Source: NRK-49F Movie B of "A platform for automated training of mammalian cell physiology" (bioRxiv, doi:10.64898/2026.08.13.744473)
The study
The authors built a device that perfuses cultured mammalian cells with timed chemical pulses in microfluidic chambers while a moving fluorescence microscope images them repeatedly. It can run a fixed schedule or adapt the pulses to the cells' fluorescence.

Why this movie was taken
It belongs to the closed-loop demonstration. NRK-49F cells (rat kidney fibroblast line) stably express ArcLight, a genetically encoded pH/voltage reporter, shown here in greyscale. One chamber is shown, presumably chamber B, run at the same time as chamber A. Normal medium (pH 7-8) flows for 5 min with control off; then, whenever mean cell fluorescence exceeds a preset level, a 30 s pulse of acidic medium (pH 1-2) is given. Pulses are not marked in the frames. 10X objective; stated imaging interval 20 s; no printed clock or scale bar. The movie is downsampled to 10%, so the field is about 2.5 mm wide (calculated from the stated calibration). Whether all 118 frames match the plotted 30 min is unsure.

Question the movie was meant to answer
How does the cells' ArcLight fluorescence behave over time under feedback-controlled acid delivery, and do all cells behave alike?

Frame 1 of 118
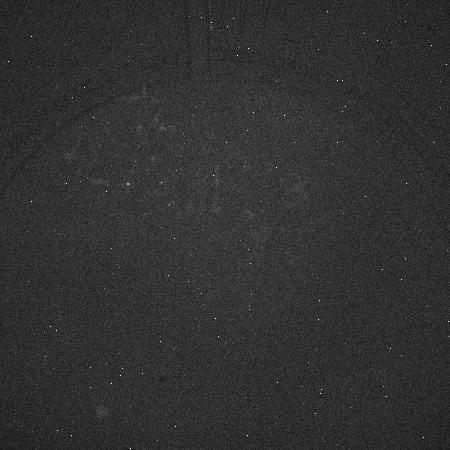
These rat kidney fibroblasts carry ArcLight, a membrane voltage-sensing domain joined to a pH-sensitive GFP variant that sits on the cytoplasmic side. In other cells, ArcLight dims when the cytoplasm acidifies, because protonation quenches the chromophore, and also when the membrane depolarizes. External acid should therefore darken the cells once protons enter and overwhelm cytoplasmic buffering. Recovery would need the acid to wash out and the cells to export protons, typically through Na⁺/H⁺ exchange and bicarbonate transport. NRK fibroblasts can also share ions through gap junctions, so neighbours may not respond independently. The experiment makes brightness trigger its own suppression: when mean fluorescence exceeds the threshold, 30 s of pH 1-2 medium follows. Such strong acid could also injure membranes or denature protein, so dimming alone would not prove reversible physiology.

At this first time point, which should fall in the control-off period in normal medium, the cells barely emit above background. Only a few faint, blurred or elongated patches suggest cells, mostly in the upper-left and central chamber, and they differ slightly in brightness. The sharp scattered points are probably camera noise, not cells. Weak signal could reflect low expression, an already acidic cytoplasm, or weak illumination or poor focus; one frame cannot separate these.

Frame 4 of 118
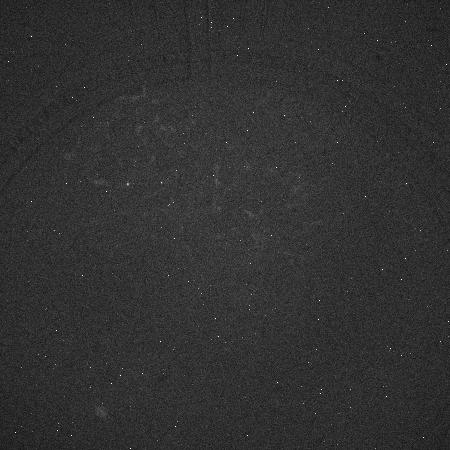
The fibroblasts hold an approximately steady ArcLight signal over this first minute or so, as expected if normal medium is still flowing and no acid has been delivered. The same faint, elongated cells remain in place in the upper-left and central chamber. Some look slightly fainter than at the start, but the difference is within the frame-to-frame noise and is not evidence of acidification, depolarization or bleaching.

A resting cell would keep such a baseline by matching metabolic acid production with proton export while its K⁺-dominated membrane potential stays stable. That balance is inferred here: signal this close to background could hide modest pH or voltage changes, and sampling every 20 s would miss brief ones. The stable positions show that these cells are staying attached under flow, so a later shift in brightness need not mean that cells were lost. Differences between cells are still too faint to separate physiology from expression level.

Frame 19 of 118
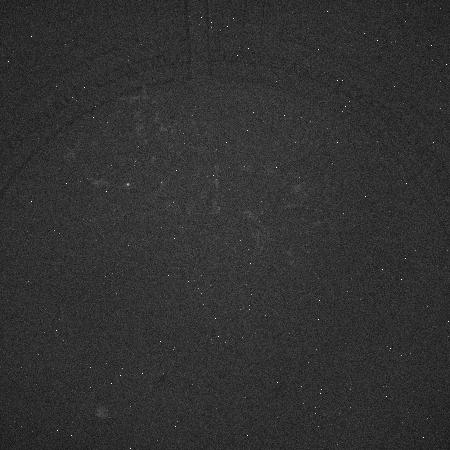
The fibroblasts did not visibly change over these roughly five minutes. The same faint cells keep their positions and outlines, and their ArcLight signal shifts no more than it flickers between neighbouring frames. This extends the earlier baseline: there is no sustained dimming of the kind expected from cytoplasmic acidification, and no obvious steady loss from bleaching. The lack of movement is unsurprising, since fibroblasts typically crawl only a micrometre or so in this time, too little to resolve here.

By the stated 20 s interval, this frame is at about 6 min, so control may just have switched on, but the uncertain timing could also place it before 5 min. Either no acid has reached the cells, or a pulse has been given and its effect is not yet detectable. If pH 1-2 medium had already bathed them, I would expect clear quenching, so the first is more likely. The cells' small differences in brightness persist, which fits uneven reporter expression or focus better than differing responses.

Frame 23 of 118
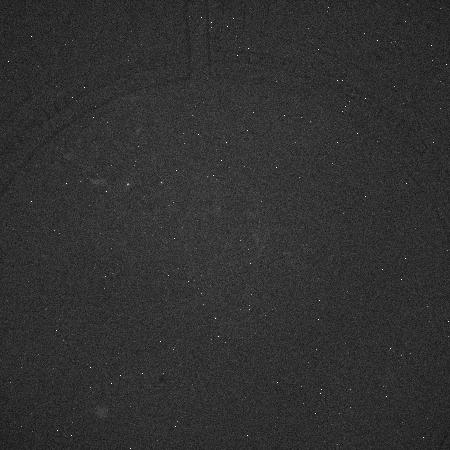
The fibroblasts have probably met their first acid pulse: ArcLight signal falls across most of the chamber. It begins to dip one sampling step earlier, by about a tenth, then drops on average to half of baseline within about 20 s. Bleaching or migration would be slower, and the sharp chamber walls and remaining patches argue against lost focus or illumination.

Protons have probably entered faster than cytoplasmic buffers and exporters could handle, protonating the chromophore. Depolarization may contribute, but in HEK293 cells a 100 mV depolarization dims ArcLight by only 30-40% (PMC4242678). The hardest-hit cells lose nearly all their signal, so quenching is the likelier main cause. Detachment or membrane damage is not excluded while they stay dark.

The response is uneven and follows position. The right-hand cells and the upper-left cluster are almost fully quenched and the thin central cell is much reduced, while patches in the lower centre keep most of their signal. One elongated cell at the left and the compact spot beside it are almost unaffected. Acid probably reaches those cells later or more dilute; alternatively, either could be pH-insensitive autofluorescence.

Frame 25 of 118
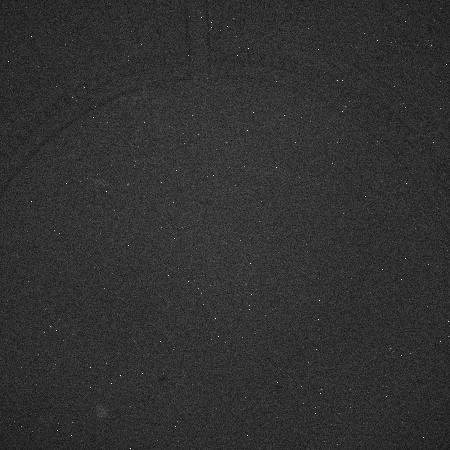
The acidification spreads to nearly all the fibroblasts, and the average ArcLight signal falls to about a quarter of baseline. The lower central patches that lagged are now quenched almost completely. The left-hand cells are spared most: over about 40 s the elongated cell dims by only about 30%, and the compact spot beside it by roughly half, although both look nearly lost against the noise.

That they dim at all weakens the earlier idea that these two are pH-insensitive autofluorescence. Their cytoplasm probably acidified less, through later or more dilute acid, stronger buffering or lower proton permeability. Brighter reporter expression could keep a cell visible longer, but would not by itself reduce its fractional loss.

A diffuse round patch near the lower left, away from the cells, barely changes, so lost illumination or a general focus shift is unlikely. That patch may be debris or autofluorescent material.

No cell has clearly recovered. A single 30 s pulse may be over by now, but residual acid and slow proton export could keep ArcLight quenched, as could lasting membrane or protein damage. Too little time has passed to tell these apart.

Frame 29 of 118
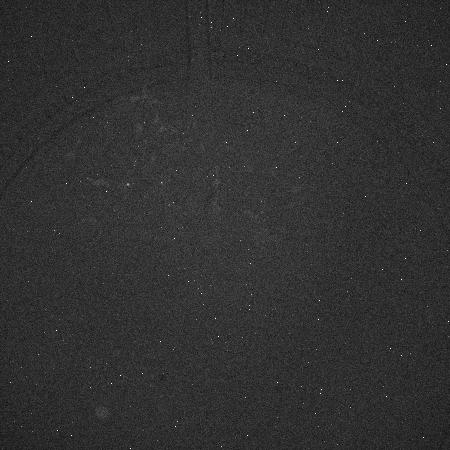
The fibroblasts are recovering from what was probably the first acid pulse. Over about 80 s ArcLight regains its signal in the same places and cell shapes, to roughly 70% of baseline on average. The upper-left cluster starts to return within about 20 s and is back to its full level within a minute. The left cell and its neighbour strengthen alongside it, the central cells follow, and the right-hand cells are slowest, at only about half. The cells therefore stayed attached, and the dimming was reversible quenching rather than bleaching or lasting reporter damage.

Acid has probably washed out, letting the cytoplasm return toward neutral and the chromophore lose its proton. The left-to-right order of return resembles fresh medium clearing one side of the chamber first, although differing proton-export rates could add to it.

Recovery in place does not prove survival: leaky, dying cells could also brighten as neutral medium equilibrates across their membranes. If mean brightness passes the threshold, this recovery should itself trigger another pulse.

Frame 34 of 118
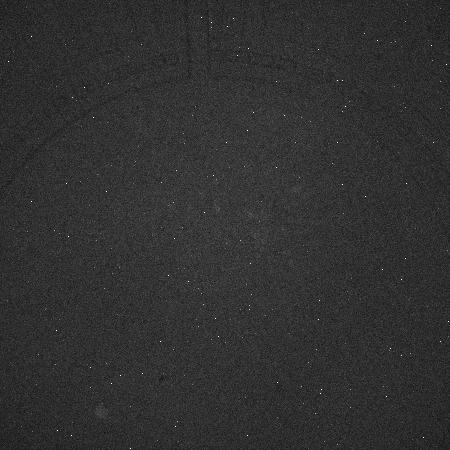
The fibroblasts have probably met a second acid pulse, perhaps triggered by their own recovery. ArcLight first climbs further, to nearly 90% of baseline. Quenching then sweeps across the chamber from the top: the upper-left cluster goes dark first, and about 20 s later the left cell and its compact neighbour lose essentially all their signal. The right-hand and lower central cells still keep much of theirs. This onset comes roughly 200 s after the first, as expected for delayed negative feedback in which acid delivery, quenching, washout and recovery each take time.

The side-to-side order is reversed. In the first quench the right-hand cells were among the first and most fully quenched, and the left cell lost only about 30%; now the left cell is emptied and the right-hand cells lag. Cells with fixed differences in proton permeability, buffering or reporter brightness should keep their rank from pulse to pulse. The acid probably took a different path or reached different strengths in the two pulses, so delivery explains the stagger better than cell identity. The reporter can still be quenched again, but this does not establish that the cells are healthy.

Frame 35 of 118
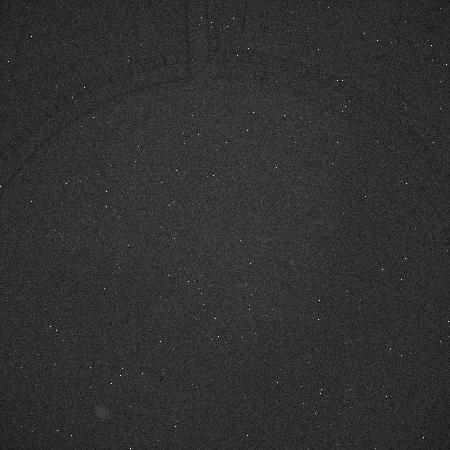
The second quench now reaches the lower central and right-hand fibroblasts, the last to keep ArcLight signal. Over this single 20 s step, the average falls to about a fifth of baseline: the thin central cell and the lower central patches sink almost to background, while the right-hand cells retain perhaps a third, too faint to make out clearly by eye. The order of loss is therefore upper-left cluster, then the left cell and its neighbour, then the centre and lower centre, with the right side last and least complete.

This is what acid entering from the upper left and weakening as it crosses the chamber would produce. The right-hand cells were hit early and hard by the first pulse, so their partial escape now is unlikely to be a protective property of those cells.

The chamber walls stay equally sharp and the diffuse lower-left patch persists, which argues against lost focus or illumination. With mean signal this low, the controller should be withholding new acid. Continued darkness would then reflect the pulse in progress, or residual acid and a cytoplasm not yet returned to neutral. No recovery is visible, and survival remains untested.

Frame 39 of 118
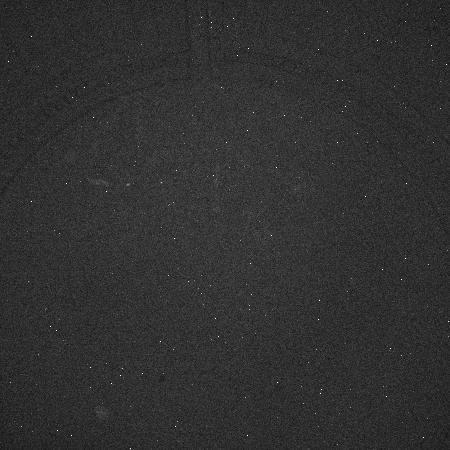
The fibroblasts are recovering from what was probably the second acid pulse, again as their cytoplasm loses protons and ArcLight is unquenched. After about 40 s near the minimum they brighten in place. The left cell climbs from about a quarter of its baseline to its full level within a minute, its compact neighbour and the thin central cell return to more than half, and the right-hand cells also regain about half. These cells have therefore stayed attached, and their reporter has survived a second quench.

The pace matches the first recovery: both times the average climbs from about a quarter of baseline to about 60% in three sampling steps. That gives no sign that acid load built up, or that proton clearance slowed, between the pulses.

The upper-left cluster is the exception. Its outer members are returning, but those nearest the chamber wall and channel opening, the first to recover last time, remain dark. They may still be acidic, or they may have been damaged, detached or lost reporter. Elsewhere, returning fluorescence still cannot separate active proton export from passive equilibration in leaky cells.

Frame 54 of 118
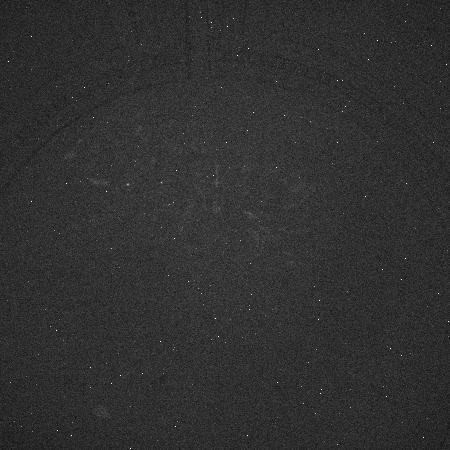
Most fibroblasts complete their second recovery, but part of the upper-left group does not return. ArcLight in the great majority of cell patches climbs over the first minute or two to about 90% of its starting level and holds there, with no new quench over about five minutes. The patches nearest the chamber wall and channel opening stay at a fifth of baseline or less. They had regained full signal after the first pulse, and went dark at the front of the second.

The returning cells have therefore probably regained nearly their earlier cytoplasmic pH. The missing ones may have detached, ruptured or lost functional reporter; cells still held acidic would have to do so for minutes while close neighbours cleared theirs, which seems less likely. Their position next to the opening suggests that they met the strongest acid, though the flow direction is not shown.

After the first recovery, quenching returned within about two minutes, so this longer pause weakens the idea of a regular feedback rhythm. Mean fluorescence may now sit below threshold, partly because these cells no longer contribute, or a delivered pulse may have failed to acidify the cells. The stable signal cannot prove that the cells still actively regulate pH.

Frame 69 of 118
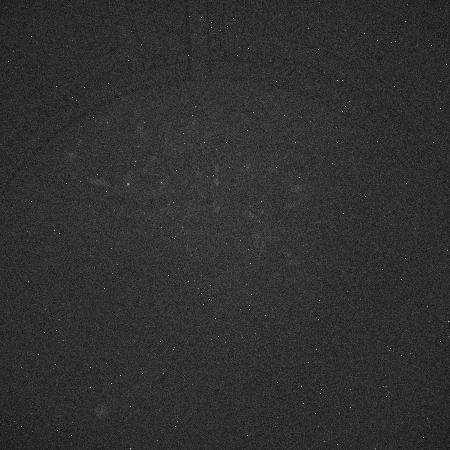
The fibroblasts hold their recovered ArcLight signal for about another five minutes, with no quench like the earlier two. Averaged over the returning cells, it stays at about 90% of its starting level and varies by only a few percent between time points. The left cell, its compact neighbour and the central elongated cells keep their places and shapes, while the upper-left patches that failed to recover remain dark.

Cytoplasmic pH is therefore probably steady in the visible cells, with any proton entry balanced by export or, in leaky cells, set by the neutral medium outside. About ten minutes have now passed since the second recovery began, which further weakens the idea of a sustained feedback oscillation. Mean fluorescence may sit just below threshold, or delivered acid may no longer be reaching the cells; without pulse marks, I cannot tell which.

ArcLight is anchored in the membrane and could remain in damaged cells, so its persistence says little about membrane integrity. Where it stays absent, lost cells or lost reporter become likelier than slow pH recovery.

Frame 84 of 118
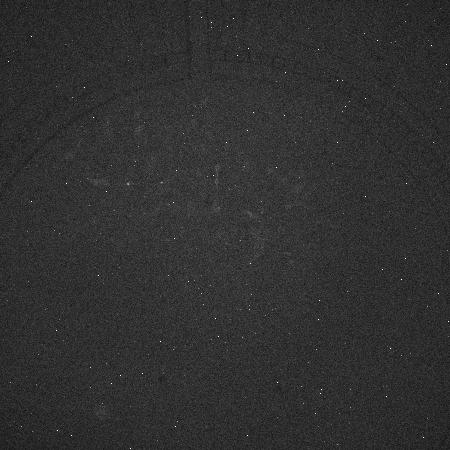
The fibroblasts hold their ArcLight signal for about another five minutes, with no shared quench like the earlier two. The left, central and right-hand cells all stay within noise of their recovered level, so cytoplasmic pH is probably still close to it. The upper-left patches that went dark in the second quench do not return. A sudden shared drop of more than a tenth would have stood out at any time point, although a smaller dip, or one in a few cells, could have been missed.

Faint cells on the right seem to come and go by eye, but as a group they show no decline, so there is no evidence of acid reaching one side only.

About fifteen minutes have passed since the second recovery began. If mean fluorescence has settled just below threshold, the loop itself would rest here: no acid is called for, and neutral medium keeps the reporter unquenched. The lost signal of the upper-left cells could help hold the mean there. Failed acid delivery would look the same, and a stable signal still cannot show whether the cells are regulating pH.

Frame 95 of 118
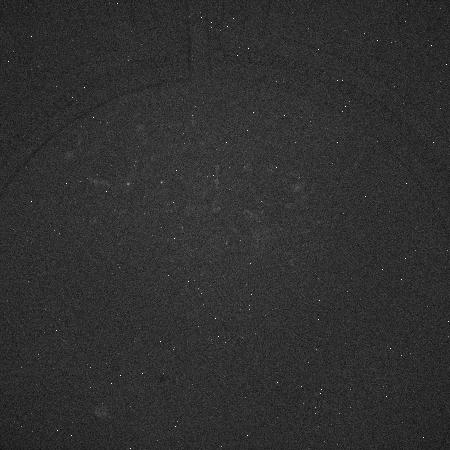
The fibroblasts hold their ArcLight signal for nearly four more minutes, with no shared quench. The left cell, its compact neighbour, the central cells and the right-hand cells stay in place at their recovered level throughout, so their cytoplasm is probably still near its recovered pH. Individual faint cells seem to strengthen or fade between neighbouring time points, but no group of cells shifts consistently, so this is not evidence of a new acid load or of cells responding separately.

The upper-left patches lost at the second quench are still dark. Nearly twenty minutes of neutral medium, if that is what is flowing, should be ample for a living cell to export its acid load, so they have more probably detached, ruptured or lost their reporter than stayed acidic.

Nearly twenty minutes have passed since the second recovery began. The visible cells' steady state still fits either a mean held below threshold or acid that no longer reaches them.

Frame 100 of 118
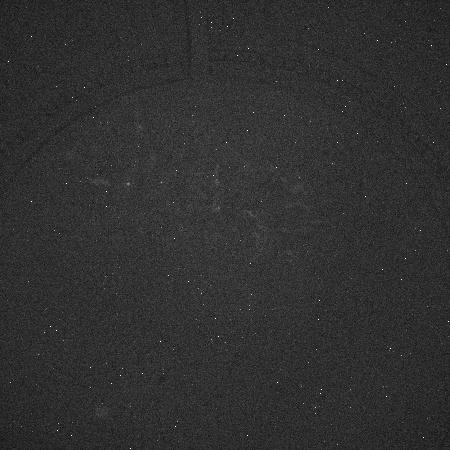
The fibroblasts did not visibly change over these 100 seconds. The left cell, its compact neighbour and the central elongated cells keep their ArcLight signal in place, so cytoplasmic pH is probably still near its recovered level. Both earlier quenches developed within a step or two and lasted at least a minute, so another of that size should have shown here.

The central cells look slightly clearer by the end, while the upper-left patch and the compact spot right of centre are fainter or more diffuse. These shifts come and go between neighbouring time points, which fits noise or focus better than cells handling acid differently.

At the stated interval this is about 33 minutes, past the plotted 30. If control had already ended, the latest quiet would only show cells resting in normal medium. That could not explain the whole pause, most of which falls before 30 minutes.

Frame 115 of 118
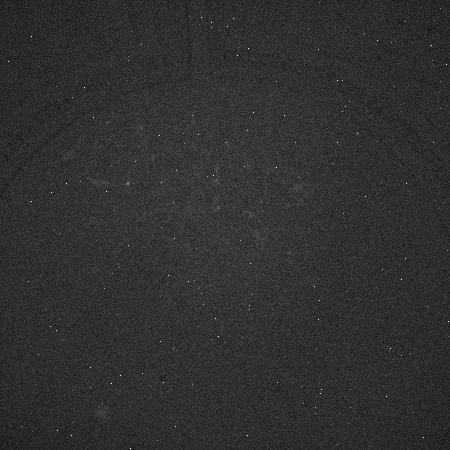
The fibroblasts did not visibly change over these five minutes. The left, central and right-hand cells keep their ArcLight signal in place at about 90% of its starting level, so their cytoplasm is probably still near its recovered pH. Chamber-wide acid would have dimmed them together, and no such dip appears. The upper-left patches lost at the second quench are still absent.

About 25 minutes by the stated interval have passed since the second recovery began, so the cells show two shared quenches, reversible in most of them, and then a long rest, not a sustained rhythm. In the companion chamber A, the same fibroblast line dims again to about half at matching frame numbers. If the two movies are in step, neither the device nor the acid supply as a whole had stopped; the rest belongs to this chamber, its own delivery or its own threshold.

The timing differences between cells changed from one pulse to the next, so they give little evidence of distinct proton handling. Whether the resting cells are actively regulating pH remains untested.

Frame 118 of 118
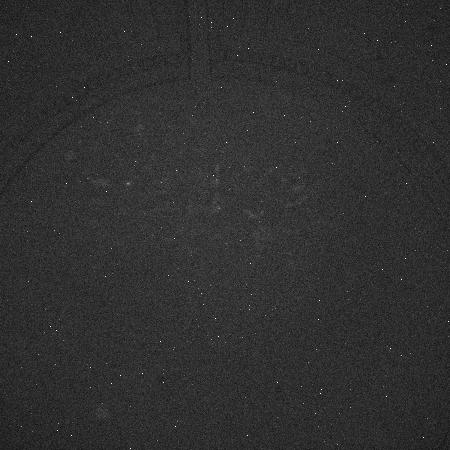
The fibroblasts did not visibly change over this last minute. The left cell, its compact neighbour and the central and right-hand cells keep their ArcLight signal in place, and none shifts beyond the noise. No shared quench begins, so the cytoplasm has probably stayed near its recovered pH to the end.

Most visible cells lost and regained signal twice, within tens of seconds of each other; a few near the upper-left wall and channel opening regained it only once. Acid entry and washout remain the likeliest cause of the shared quenches, but without pulse marks or a pH measurement that is an inference. Each cell is faint, so a minority with different proton handling could still be missed.

The long rest that followed fits either a mean held below threshold or acid no longer reaching the cells. It does not show whether the remaining cells survived with intact membranes.

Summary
ArcLight reports cytoplasmic pH and membrane voltage in these fibroblasts, and acid should quench it as protons enter. Because brightness triggers acid delivery, recovery can provoke the next pulse. At the stated 20 s interval, about 60 faint cell patches held a steady baseline for 7 min. Their mean signal then fell to a quarter by 8 min and returned to nearly 90% by about 10 min 20 s. A second quench, from 10 min 40 s, reached a fifth by about 11 min 20 s, and recovery was more than half complete by 12 min 40 s. Most cells then stayed at about 90% of baseline to the end (39 min). If the 118 frames instead span the plotted 30 min, all times shrink by about a quarter.

Proton entry and washout probably drove both cycles, although no pulse or pH was recorded. The nearly complete loss in many cells exceeds the 30-40% dimming that a 100 mV depolarization causes in HEK293 cells (PMC4242678). A few upper-left patches recovered fully from the first quench but never from the second. Chamber walls stayed sharp, so focus does not explain either change.

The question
ArcLight fell in two shared quenches (frames 22–25 and 33–36), recovered (frames 25–32 and 36–50), then stayed steady (frames 50–118). That fits acid feedback, but pulses are unmarked, so cause and threshold crossing are inferred. Chamber A, the companion run, quenched five times, as late as frames 101–104. The resting state is therefore not what every chamber did.

The cells did not all behave alike, in two ways. They quenched within tens of seconds of each other but in an order that reversed: the right-hand cells were hit early and the left cell lost only 30% in the first quench, whereas in the second the left cell was emptied and the right-hand cells lagged. A cell's loss in one pulse did not predict its loss in the other, so uneven acid delivery explains this better than fixed cell differences. Second, the upper-left cells nearest the wall and channel opening lost at least four-fifths of their signal for good.

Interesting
1. Some upper-left cells survive one quench but not the next (compare frames 1, 31 and 54). They dim at the front of the second pulse and never return, while close neighbours do. They probably detached, ruptured or lost reporter after the strongest acid. I am confident of the loss, unsure of the cause. Brightfield imaging and a dead-cell dye would distinguish these.

2. The reversed order suggests that the acid path through the chamber changed between pulses. I am fairly confident of the reversal and less so of its cause. A tracer dye in the acid, with repeated fixed pulses, would test this, and would show how much each cell's quench depends on its own proton handling.

3. The cells rest after two cycles, although acid still quenches cells in chamber A. Lost upper-left signal, incomplete recovery elsewhere and a slight fall in background could hold the measured mean below threshold. The mean was only slightly higher just before the second quench than during the rest, so this works only if acid arrives within a step or so of the command; with a longer delay, the second pulse was called at a lower brightness than the resting level, and failed delivery becomes likelier. I am sure of the rest and unsure of its cause. The valve log and a late, forced acid pulse would separate these.

